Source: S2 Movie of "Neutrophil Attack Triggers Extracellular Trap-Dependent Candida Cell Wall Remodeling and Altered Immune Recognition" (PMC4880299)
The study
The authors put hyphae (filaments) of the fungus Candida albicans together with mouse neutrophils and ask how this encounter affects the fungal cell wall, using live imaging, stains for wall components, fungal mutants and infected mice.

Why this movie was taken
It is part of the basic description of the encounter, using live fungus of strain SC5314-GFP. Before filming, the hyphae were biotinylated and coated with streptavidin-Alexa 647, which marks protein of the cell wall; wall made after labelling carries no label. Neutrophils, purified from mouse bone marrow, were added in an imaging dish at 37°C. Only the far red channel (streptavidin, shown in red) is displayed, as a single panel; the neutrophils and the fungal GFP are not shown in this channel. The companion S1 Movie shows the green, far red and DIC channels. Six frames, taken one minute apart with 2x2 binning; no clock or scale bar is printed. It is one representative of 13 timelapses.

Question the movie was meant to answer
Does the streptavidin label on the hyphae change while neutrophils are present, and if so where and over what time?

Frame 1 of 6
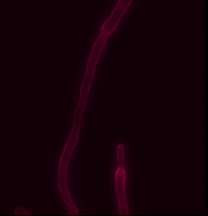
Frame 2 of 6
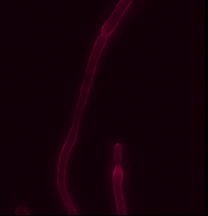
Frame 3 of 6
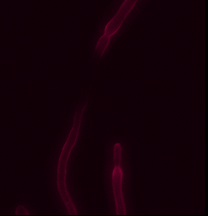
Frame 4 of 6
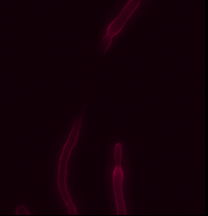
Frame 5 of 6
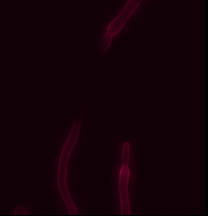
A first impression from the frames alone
Label loss has two phases: partial fading, then near-complete loss along a long segment at almost the same time. Seen: in frame 2 the wall is still traceable with only partial, one-flank fading. By frame 3 about six hyphal widths are almost empty. Later frames only trim the edges. Steady bleaching or first-order digestion starting at touch would not obviously give slow-then-abrupt loss along the whole segment. Inference: an early leak or contact effect may be followed by a burst (degranulation, oxidase assembly or closure of a tight contact). Alternatively, the cell simply finished spreading within the unsampled minute.

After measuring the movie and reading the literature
Fungal wall label vanishes as neutrophil wraps hypha
The label on the fungal wall fades a little in the first frame showing a neutrophil on the filament and is almost gone one minute later, but the companion movie shows the cell was still settling between those frames, so a two-step attack is not shown.

When a mouse neutrophil lands on a Candida hypha, the fluorescent tag on the fungal wall disappears beneath it. The first reader saw slight fading in frame 2 and near-complete loss in frame 3, and suggested a slow leak followed by a burst. The direct test, imaging every few seconds with a membrane marker, does not exist in this paper: contact times fall between one-minute frames.

The sequence itself is real, in one hypha. After correction against unattacked wall, the deepest point is at 0.74 in frame 2 and at the noise floor in frame 3; control wall loses 3-7% of its starting value per frame. Two details need correcting. Both flanks fade, the neutrophil side more. The loss is not simultaneous: frame 3 is graded outward, and flanks go on losing label, for example 0.51 to 0.11 at row 109 by frame 4.

The companion movie shows what the red channel hides. The neutrophil is free in frame 1, rounded on the hypha in frame 2, and flat along it in frame 3. The two 'phases' can therefore be two stages of arrival.

Local loss at attachment occurs in 3 of 3 encounters; a slight fall followed by near-complete loss within a minute occurs in 1 of 3. In the UV-inactivated hypha the first two minutes show similar proportional loss at the centre, whichever control patch is used; later steps depend on display clipping. In the Hwp1-GFP movie the loss advances along the hypha as the neutrophil moves.

Some measurements go against this reading. In frame 2 the cell outline covers rows 87-99, yet that wall holds 0.95-0.97 of its label, and row 93 is at 0.03 a minute later. In the UV movie, 2 of 2 apparent side contacts cost no measurable label, and loss appears after wrapping. Overlap in projection need not be contact, but a short lag, perhaps ended by wrapping, stays open; I lowered the probability of the plain arrival explanation to about 0.65.

The source paper shows this cell in Fig 1A. Its averages fall more in the second interval in Figs 1D and 5C, but more in the first in Fig 1H. Such averages cannot separate a lag from random contact times. The paper links the damage to NADPH oxidase; this movie tests no mechanism. Oxidation within seconds of uptake is known for bacteria.

Verdict: real fading, already plotted in the source; a two-phase mechanism is not supported, and a short lag is untested.

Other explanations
1. True lag then burst (degranulation, oxidase assembly or seal closure). For: frame-2 rows 87-99 covered but hardly faded, then nearly empty; in S7/S8, 2 of 2 apparent side contacts (frames 3 and 12) cost no measurable label (ratio 0.99-1.02 at frames 3-4) and loss appears after wrapping. Against: contact may be overlap in projection, the frame-12 cell is only on its way to wrapping, no shared late drop in S8 or S4. About 0.27.
2. Bleaching or focus as the cause. Control wall loses 23% over six frames and stays sharp. About 0.01.
3. Optical masking by the neutrophil. Against: the paper states that controls show loss of labelled protein (text and legend of S1 Fig only); after neutrophil lysis, sites of beta-glucan exposure remain low in streptavidin (Fig 2); in S3/S4 wall stays dark after the cell moves on. About 0.03.
4. Other or mixed, including dye destruction without a lag but with unequal local rates: about 0.04. Dye destruction versus protein removal is a separate question that these pixels do not settle.

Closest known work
PMC4880299 (source; opened by passages and figures) is nearest: same cell, same fading, plotted per minute. Left over: only the unresolved question of a short lag between touch and loss.
PMC5839695 (opened, passages): bacteria taken up by neutrophil-like cells are oxidised within seconds of phagocytosis, depending on NOX2 and partly on myeloperoxidase. Same: rapid change tied to enclosure. Different: bacteria, whole phagosomes, a redox probe.
PMC5897098 (abstract only): macrophages form incompletely sealed tubular phagosomes on C. albicans hyphae; similar geometry, different cell, no label loss in the abstract.
PMC5021349 (abstract only): neutrophils on C. albicans biofilm hyphae in time-lapse; concerns extracellular traps.

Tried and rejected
Bleaching, saturation and focus. Released label beside the hypha in frame 3: none found. A late shared drop in S8: not found with three control patches and three assumed black levels, but the level changes the later steps, so my first near-exponential statement was narrowed. Label loss at the transient side contact in S8 frames 3-4: none beyond about 2%. Touch without loss in S4: not decidable, because the bin nearest the tip is noisy (0.62, then 0.83) and line placement shifts. Searches for a measured lag at neutrophil-hypha contact added nothing closer.

